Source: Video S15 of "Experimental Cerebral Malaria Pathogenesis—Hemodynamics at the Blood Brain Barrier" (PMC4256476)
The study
The authors use intravital confocal microscopy through a craniotomy in anaesthetised young CBA/CaJ mice to compare blood cells and small vessels of the brain cortex in two malaria infections: Plasmodium berghei ANKA, which causes experimental cerebral malaria, and P. yoelii 17XL, which causes very high parasitemia without neurological impairment.

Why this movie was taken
It is the P. yoelii 17XL (hyperparasitemia, imaged on day 5, parasitemia above 50%) example for macrophages, paired with a movie from a P. berghei ANKA mouse. The vessel is a cortical postcapillary venule. Green: Pacific blue-conjugated anti-CD11b antibody injected intravenously, false-coloured, marking the surface of macrophages. Red: Evans blue, injected intravenously, filling the vessel lumen; unlabelled blood cells appear dark against it. Single panel, 50 frames, printed clock 0.00 to 79.87 s (about 1.6 s per frame). Scale bar 20 µm.

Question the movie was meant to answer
In a mouse with hyperparasitemia, where are CD11b-labelled cells relative to the venule, how many are there, and how do they behave over time compared with the flowing blood?

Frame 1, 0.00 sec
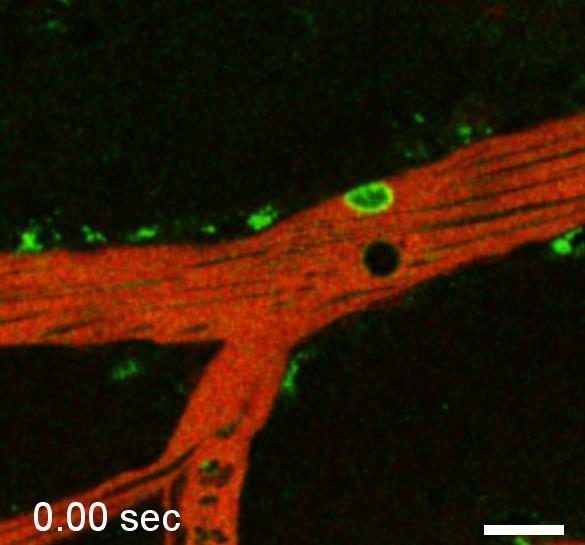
This is a cortical postcapillary venule, about 24 µm wide and joined by smaller branches, which normally collects blood from capillaries. Its endothelium forms part of the blood-brain barrier and is also where leukocytes typically slow, roll and adhere through selectins and integrins; CD11b is the alpha chain of one such integrin, Mac-1. The movie asks whether heavy P. yoelii parasitemia, without cerebral disease, brings CD11b-positive cells to this wall, and whether they hold there against flow.

At this moment the venule is open and perfused. Red cells in the main trunk are smeared into thin streaks along its axis, as expected when they move quickly during the scan. They are widely spaced in plasma, which fits the anaemia this infection causes. In one branch, red cells keep rounded outlines, so flow there may be slower.

One oval CD11b-positive cell, about 12 µm long with a bright surface rim, lies against the endothelium, probably adherent. A round cell nearby, about 9 µm across and carrying at most a faint rim of CD11b, is probably another leukocyte; its crisp outline suggests it too is slow or arrested. Outside the lumen, irregular CD11b-positive patches line the vessel, probably perivascular macrophages that the injected antibody reached. Evans blue remains largely within the lumen, with no gross leak visible.

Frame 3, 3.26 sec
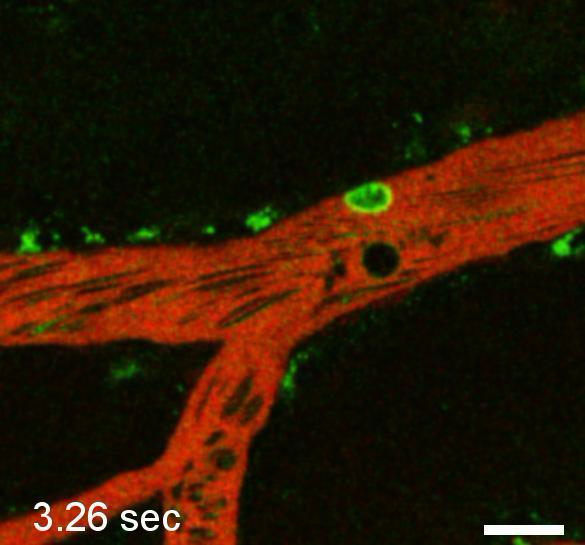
The CD11b-positive cell is holding against the endothelium while blood passes it. It keeps its place and oval outline over 3.3 s, whereas the red-cell pattern around it is replaced from frame to frame. Typical leukocyte rolling would have carried it visibly along the wall in this time, so it is probably firmly adherent, although the molecules responsible cannot be identified here.

The round cell with little or no CD11b is also stationary. It appears mid-lumen, so it is probably anchored to the wall above or below this optical section. Less-streaked red cells appear beside it at the venule junction, suggesting locally slow or disturbed flow, but the trunk stays perfused.

The side branches deliver red cells in an uneven supply: the smaller one is nearly cell-free now. Weak signal within some passing dark cells could be parasite-related autofluorescence rather than CD11b, but this is a guess. The extravascular CD11b-positive patches do not move, consistent with resident perivascular macrophages.

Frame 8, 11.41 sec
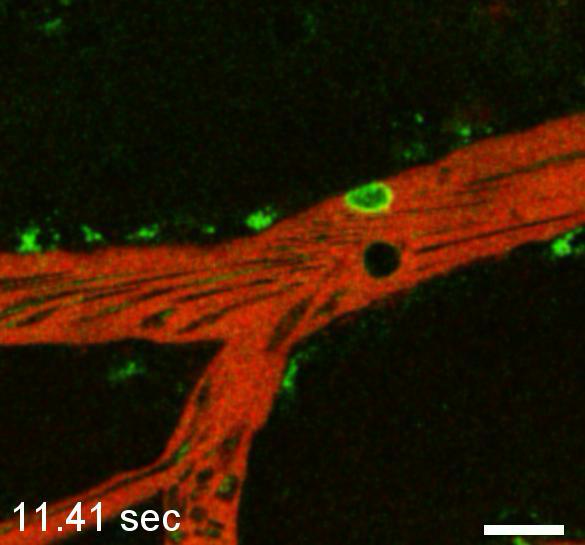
The CD11b-positive cell remains fixed to the endothelium after more than 11 s of flow, with no measurable crawling or spreading, which strengthens the case for firm adhesion. No second bright-rimmed cell has arrived, so recruitment to this segment is still sparse. The round cell, at most faintly labelled, is equally immobile.

Red-cell flow, by contrast, is fluctuating. In the larger branch the cells have switched repeatedly between long streaks and compact outlines, suggesting changing speed, perhaps with breathing or uneven capillary supply, although slow scanning samples this poorly. The smaller branch emptied of red cells and now carries a thin file again.

Compact red cells had kept appearing beside the round cell, in a changing arrangement, but now streaks pass there. They were therefore probably slowing briefly where the streams meet, rather than sticking. Faintly signalling cells also keep moving through without lodging; their source is still unproven.

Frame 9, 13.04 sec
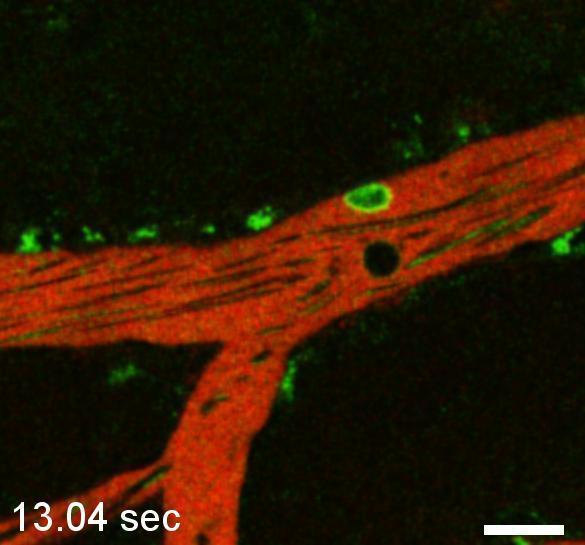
The larger side branch is now delivering mostly plasma. The crowd of compact red cells in its lower part 1.6 s ago has cleared, leaving a few isolated cells in an otherwise Evans blue-filled lumen, while the trunk still carries many streaked red cells. The branch has kept its width, so constriction is unlikely to explain the gap. More probably, red cells divide unequally at capillary forks upstream, an effect made more obvious by anaemia, although some could be passing outside the optical section. The clearing also shows that the crowded cells were not stuck to the endothelium.

A faintly signalling streak, over 30 µm long, now lies in the trunk beside the round cell, so its source is moving quickly. It lacks the bright rim of the adherent leukocyte, but smearing could hide one, so CD11b labelling cannot be excluded.

The adherent CD11b-positive cell and the round cell both hold their places through these flow changes.

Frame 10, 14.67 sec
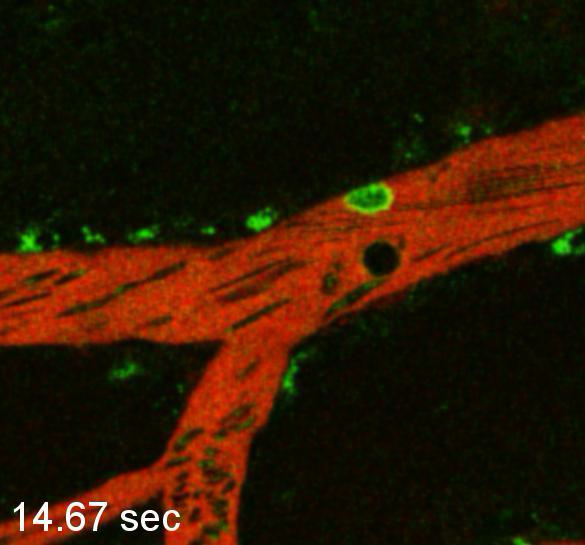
The larger side branch is carrying red cells again. A dense group of compact cells fills its lower part, near the mouth of the smaller branch, while the stretch closer to the trunk is still mostly plasma. The smaller branch has lost its file of cells in this section. Vessel widths are unchanged, so the plasma-rich interval was brief and probably reflects uneven upstream supply rather than a blockage. The compact outlines suggest slower flow here than in the trunk, where many streaks downstream or upstream of the junction are also shorter than before, so speed there may have dipped.

Many of the crowded cells, only about 3–5 µm across in section, contain faint signal, whereas the round cell remains dark. That makes simple background an unlikely source and favours something in infected red cells, perhaps parasite autofluorescence, over CD11b-positive leukocytes, though this remains unproven.

The single CD11b-positive cell stays fixed at the endothelium, with no newcomer beside it.

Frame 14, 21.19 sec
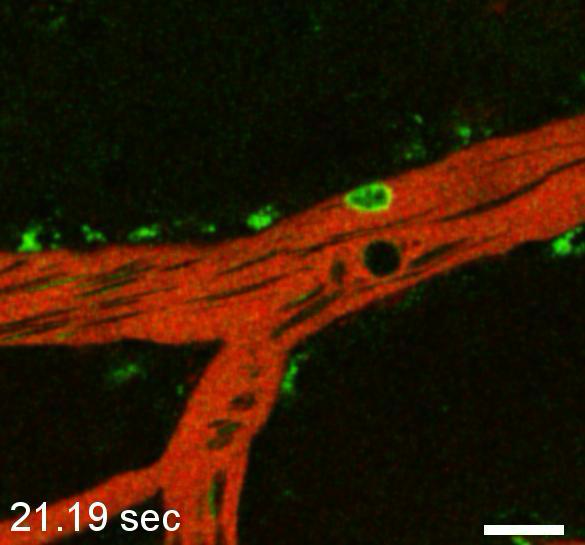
The larger side branch has gone through another cycle of uneven red-cell delivery without any vessel narrowing. The crowd of compact cells gave way to long streaks within 1.6 s, then compact cells again, then mostly plasma, and now a few cells are passing. At its fastest-looking point, the streaked cells kept to the wall opposite the smaller branch, leaving the other half cell-free. The smaller branch has been almost empty of red cells, so its plasma probably runs alongside them in a laminar stream with little mixing.

Compact red cells reappeared beside the round cell after being absent, supporting a pocket of slow flow, perhaps caused partly by the round cell obstructing the stream.

In several compact cells, the faint signal lies inside the dark outline rather than on a rim, which again favours infected red cells over CD11b-positive leukocytes.

The CD11b-positive cell has neither crawled nor detached over 21 s, and no second one has joined it.

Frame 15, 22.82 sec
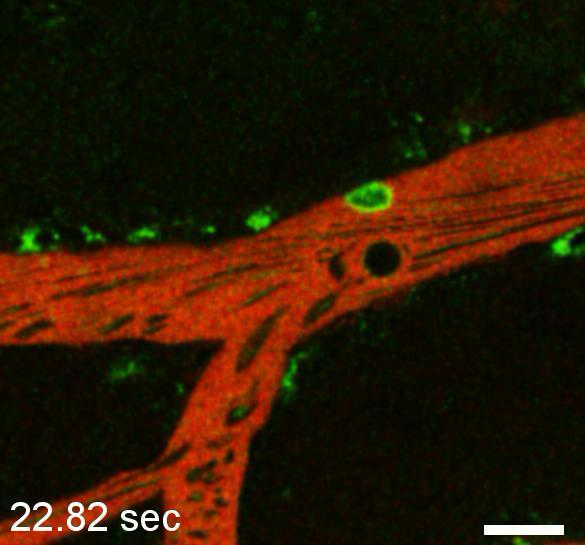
The smaller side branch is again delivering red cells: a thin file of elongated cells runs along it, with one cell crossing its mouth into the larger branch. Its nearly cell-free interval was therefore not a lasting blockage. The lower part of the larger branch has refilled with separate compact cells at unchanged width, again fitting fluctuating upstream supply. Earlier notes leaned too heavily on compact outlines as evidence of slow flow, because cells moving against the scan can look shortened.

One cell in the larger branch, about 8 µm long, holds a discrete internal spot of signal without a bright rim. This resembles a parasite inside a red cell more than surface CD11b, but the section cannot prove it.

Beside the round cell, a compact cell occupies nearly the same place as 1.6 s ago; it may be lingering, or have been replaced. The adherent CD11b-positive cell remains fixed and alone.

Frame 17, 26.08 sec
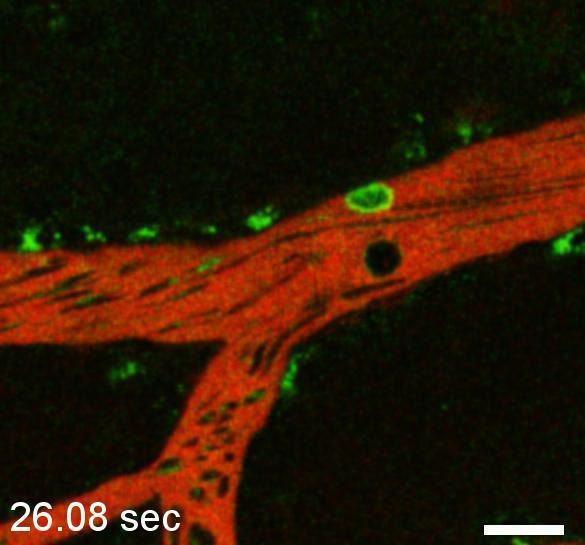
The trunk and larger branch keep flowing, and their red cells change appearance together. At 24.45 s they are mostly long, sparse streaks, including one about 20 µm long in the branch with signal along its interior; by 26.08 s they are short, and the branch looks crowded. Shared timing suggests a common cause, such as a breathing-related speed change, or the relation between cell motion and scan. Because moving with or against the scan alters how many cells are caught as well as their length, earlier notes were too confident that sparse and crowded frames meant changing red-cell supply.

The compact cell that seemed to linger beside the round cell has gone, so it was not firmly stuck. A streak now passes between the round cell and the wall, so plasma and red cells can still slip past it.

Several passing cells carry signal inside or along one edge, still unresolved between infected red cells and smeared leukocytes. The adherent CD11b-positive cell has not moved, and remains alone.

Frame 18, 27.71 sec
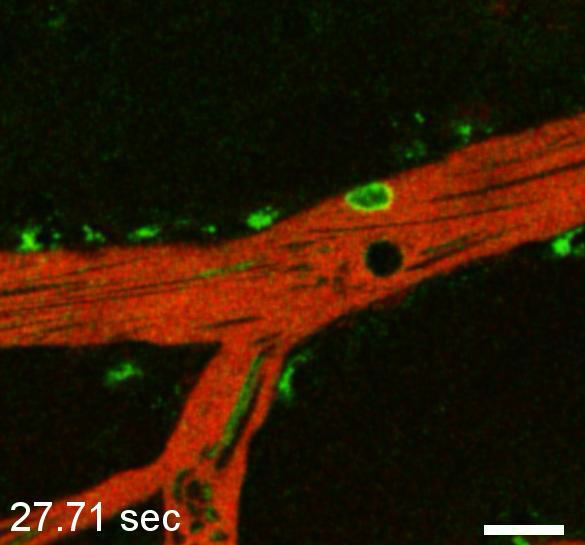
The larger side branch is carrying blood in two side-by-side streams. Near the trunk, two long streaked cells hug the wall opposite the smaller branch, while the half on the smaller branch's side is almost cell-free. The smaller branch itself shows almost no cells, so its plasma probably flows in beside the cells with little mixing, as suggested earlier. At 26.08 s compact cells were spread more widely across the branch, so the boundary between the streams probably shifts as their relative flow changes.

The two neighbouring streaks are similarly long, about 25–30 µm, but only one carries strong signal. The signal therefore differs from cell to cell rather than coming from general background. Infected and uninfected red cells would fit, but a smeared CD11b-positive leukocyte is still possible.

Trunk cells are long streaks again, while lower in the branch they remain compact, so the changes in streak length are not uniform across the network. The adherent CD11b-positive cell and the round cell stay fixed.

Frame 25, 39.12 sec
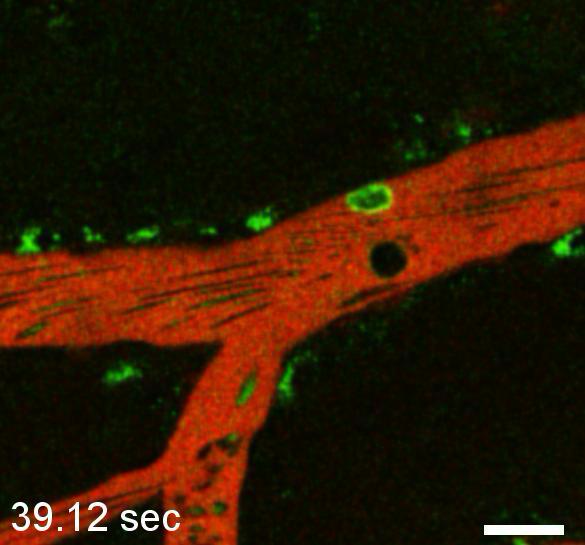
The adherent CD11b-positive cell has resisted flow for 39 s without visible crawling or detachment, and no second cell has settled beside it. The round cell behaves differently: it has begun to creep along the trunk, away from the branch mouth, gaining about 1 µm since 27.71 s against the tissue beside it. It may be crawling, or its attachment may be slipping under flow. Even at this parasitemia, these two held cells leave the venule well perfused.

The smaller branch was nearly cell-free until 32.60 s, when it released elongated cells. One then lay along its own side of the larger branch, supporting separate laminar streams; a thin file continues now.

At 32.60 s a strongly signalling streak, at least 25 µm long, crossed the lower larger branch, and a filled, rimless body about 9 µm long is passing now. Some transients may therefore be circulating CD11b-positive leukocytes, a possibility earlier notes underweighted against infected red cells.

Streaked and compact cells have swapped positions along the larger branch, sometimes with an abrupt boundary across it. As each frame is scanned over time, brief speed pulses may explain the differences I read as uneven flow between vessel segments.

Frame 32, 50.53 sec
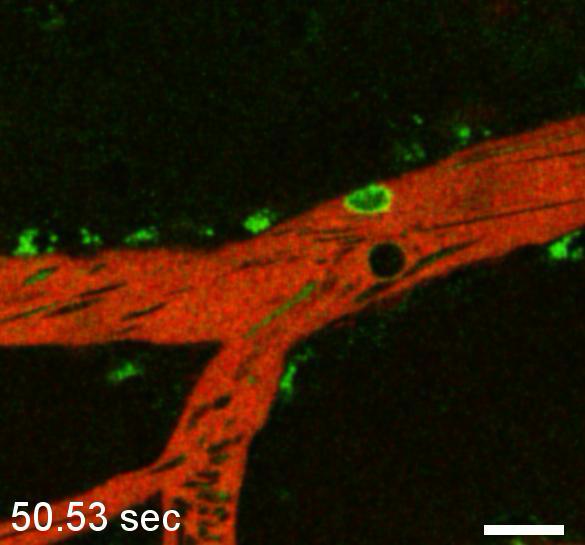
The branch and trunk streams join in front of the round cell, which helps explain the changing flow around it. A signal-bearing streak about 20 µm long now runs obliquely from the larger branch's mouth toward this cell, as another did at 42.38 s, while other cells pass between it and the near wall. In a collecting venule, that geometry would place both held cells just downstream of the confluence, although streaks alone do not show flow direction.

The smaller branch carried several cells around 42 s, then emptied, and carried a few again at 47.27 s. At 48.90 s it was empty and the larger branch held only a handful of compact cells, while the trunk still carried many; the larger branch is crowded again now. Part of this variation is therefore probably uneven upstream supply, despite the scan effects noted earlier.

The CD11b-positive cell has stayed attached for over 50 s without a newcomer. The round cell has now crept about 2 µm from its starting place, on the same course away from the branch mouth. Its edge carries a faint rim of signal, far weaker than the bright cell's, so it may be weakly CD11b-labelled.

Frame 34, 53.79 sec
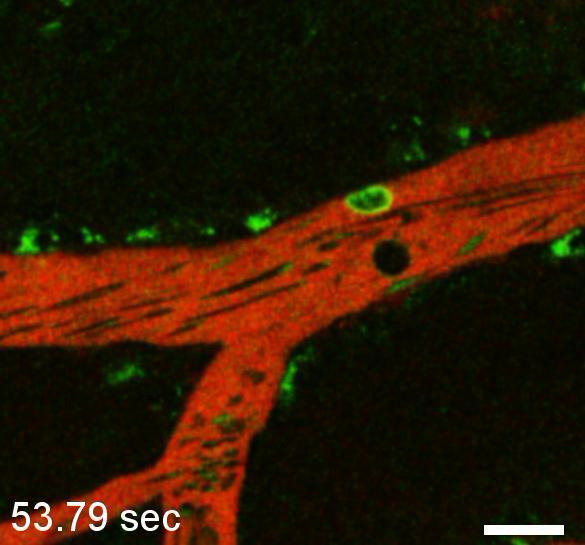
The round cell keeps creeping along the trunk, away from the branch mouth. It gains about 0.8 µm on the neighbouring tissue over these 3.3 s, bringing it nearly 3 µm from where it began, while the CD11b-positive cell does not travel with it. It could be slipping on a flexible attachment under flow or crawling slowly; a freely carried cell would already be gone. Its faint rim is weaker again, leaving weak CD11b labelling uncertain.

A small dark body, about 3–4 µm wide, appears in the lumen between the two held cells, where none was distinct 1.6 s earlier. It is the size of a small cell or a platelet clump.

Red cells keep replacing one another around it. At 52.16 s the trunk carried fine streaks and the larger branch a few long ones; now trunk streaks are thicker and shorter, and the lower branch is crowded with compact cells, several bearing signal. Two short signal-bearing streaks lie near the branch-side wall beyond the junction, consistent with poorly mixed streams.

The CD11b-positive cell remains firmly attached and alone.

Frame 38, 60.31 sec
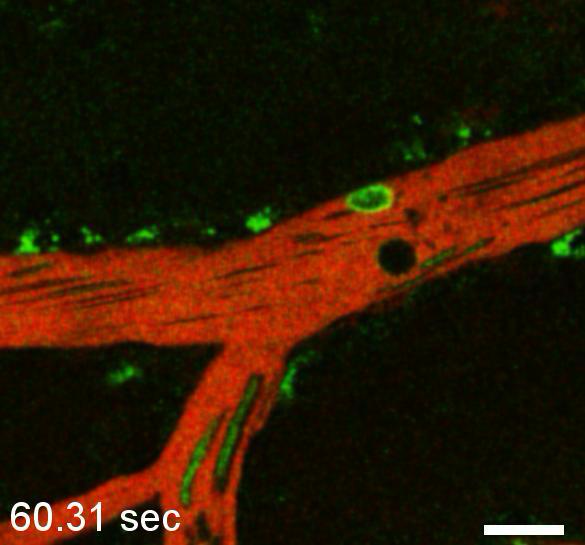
The round cell is still creeping, gaining about another 1.4 µm along the trunk, away from the branch mouth, while the CD11b-positive cell barely moves. This averages about 0.2 µm/s, far slower than the rolling of monocytes in malaria-infected brain venules, about 5–23 µm/s [PMC4102563]. Slow crawling is possible, but so is slippage of its attachment under flow. The dark body about 3–4 µm wide persists between the two held cells and moves with the round cell. It may be a small cell, a platelet clump or part of the round cell out of section.

Two signal-bearing cells cross the larger branch side by side as 25–30 µm streaks. Their signal runs centrally between dark margins, and at 55.42 s it occupied only part of a streak. A smeared CD11b rim should instead mark the edges, so infected red cells, expected to be common at this parasitemia, are favoured.

The CD11b-positive cell remains attached and without a bright-rimmed neighbour.

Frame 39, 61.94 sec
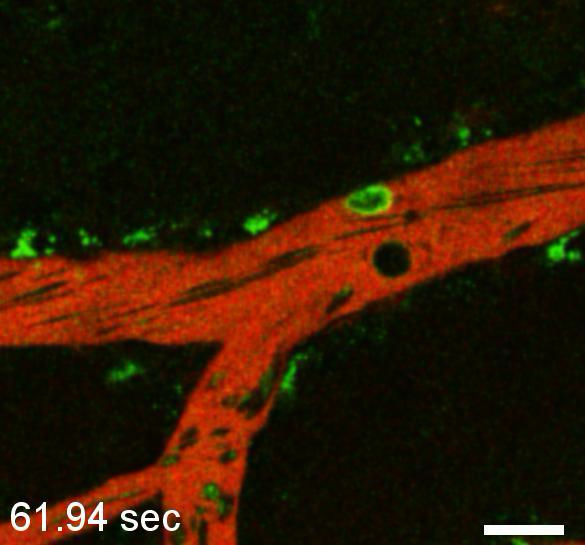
The round cell holds its new position beside the venule wall tissue. It appears to step back about 1 µm toward the branch mouth, but the extravascular CD11b-positive patches at the same level shift back by about as much. This is therefore a brief movement of the whole tissue, perhaps with a breath or heartbeat, and not a retreat of the cell. The creep seen at 60.31 s still stands. The small dark body between the held cells also persists, which suggests it too is attached.

The larger branch has replaced its two signal-bearing streaks with about ten scattered compact cells. Several contain an off-centre spot or patch inside a dark outline, and others carry little signal. This mixture again favours infected and uninfected red cells, without excluding small labelled bodies. The smaller branch carries a thin file again.

The CD11b-positive cell stays attached and alone, its interior still unevenly labelled.

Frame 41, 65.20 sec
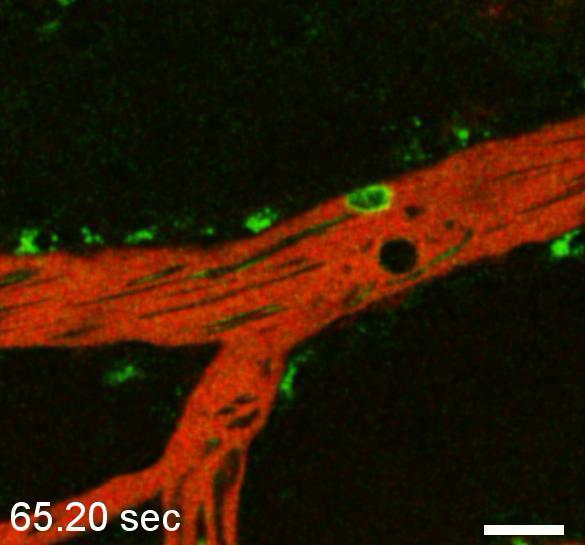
The larger branch briefly delivers almost pure plasma and then refills. At 63.57 s it is nearly cell-free at unchanged width while the trunk carries many fine streaks; by 65.20 s elongated cells line up in its lower part, with compact ones above. This again suggests intermittent upstream supply, although very fast cells could be missed by the scan.

The round cell creeps on by a further half micrometre or more along the trunk, away from the branch mouth, reaching about 4.7 µm from its starting place, while the CD11b-positive cell does not advance. Such net, one-way motion fits crawling or slippage on its attachment. A signal-bearing streak curves between it and the near wall, so passing blood is probably steered around it.

The small dark body persists, and a second, about 3 µm wide, holds its place beyond the round cell for 1.6 s. Both could be platelets or small clumps in slow flow, but this is a guess. The CD11b-positive cell remains attached and alone.

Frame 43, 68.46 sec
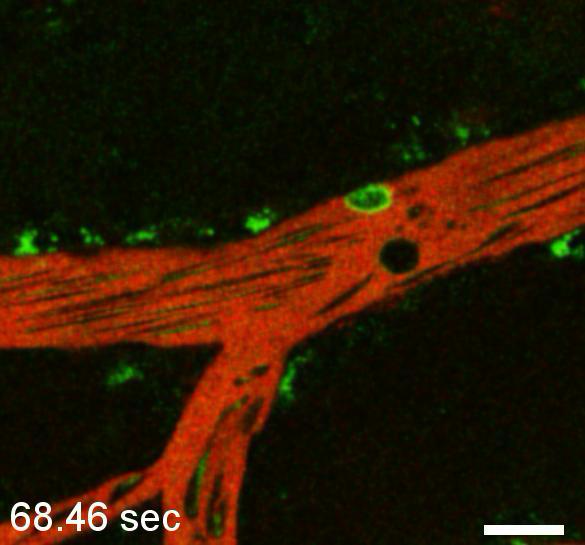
The two held cells may be sheltering a pocket of slow flow. The two small dark bodies noted earlier are still there after 3.3 s of rapid blood exchange, staying within about 1 µm of their places. At 68.46 s several smaller bodies, roughly 1–2 µm across, appear around them. Platelets or cell fragments held near the wall would fit, but the newest have been seen only once, so a growing clump is not established.

The round cell gains only about 0.4 µm and is now about 5 µm from where it started, so it continues its slow creep without being swept away. Dark streaks pass between it and the near wall, confirming that this side remains perfused.

In the larger branch, compact cells replace streaks, and long streaks then return lower down. At 66.83 s, two compact cells there contain signal inside dark outlines while neighbours show little, again favouring infected red cells. The smaller branch was nearly empty until elongated cells entered at 68.46 s.

The CD11b-positive cell remains attached, with no second bright-rimmed cell beside it.

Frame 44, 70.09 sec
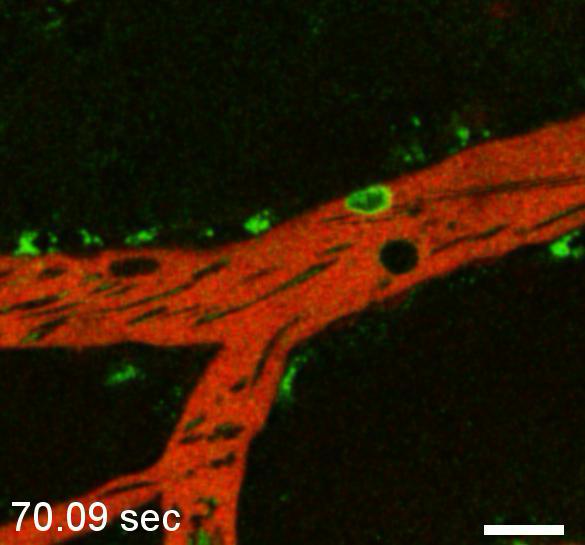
A large, smooth-edged body, about 12 by 4–5 µm, now travels or rests close to the trunk wall on the far side of the branch mouth from the arrested cells. It is much less smeared than nearby red cells and lacks a CD11b rim, so it is probably a slow, unlabelled leukocyte near the endothelium. A stretched red cell in the slow wall layer remains possible, and one appearance cannot show rolling or adhesion.

Around the arrested cells, the two persistent small dark bodies remain, but most of the smaller ones have faded or gone, so they were not a growing clump. Fine streaks now run close beside the CD11b-positive cell and between the two arrested cells, so any sheltered pocket is narrower than I suggested, or the persistent bodies are themselves attached.

In the larger branch, compact, mostly dark cells replace the signal-bearing streaks. The CD11b-positive cell and round cell hold position.

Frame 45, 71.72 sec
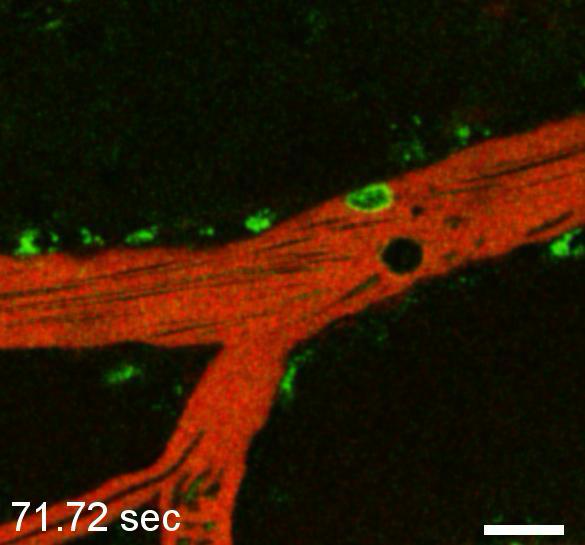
The large, smooth-edged body near the trunk wall was not firmly adherent: it has left this section within 1.6 s. A leukocyte rolling briefly, or a red cell in the slower wall layer, could both do this, so my preference for a leukocyte is now weaker. Only the two long-held cells remain in this stretch.

The trunk's thick, short streaks give way to fine ones tens of micrometres long, probably reflecting faster flow, although scan timing also stretches cells. The upper part of the larger branch is nearly cell-free at unchanged width. Lower down, compact cells, at least one signal-bearing, sit beside a thin dark line that curves out of the smaller branch and hugs its own side, again fitting laminar streams with little mixing.

The round cell advances about 0.8 µm along the trunk, away from the branch mouth, while the CD11b-positive cell and the extravascular patches at its level shift far less. Its creep is therefore real, and has now carried it nearly 6 µm. Small dark bodies persist or reappear nearby, still unidentified. The CD11b-positive cell stays attached, with no bright-rimmed neighbour.

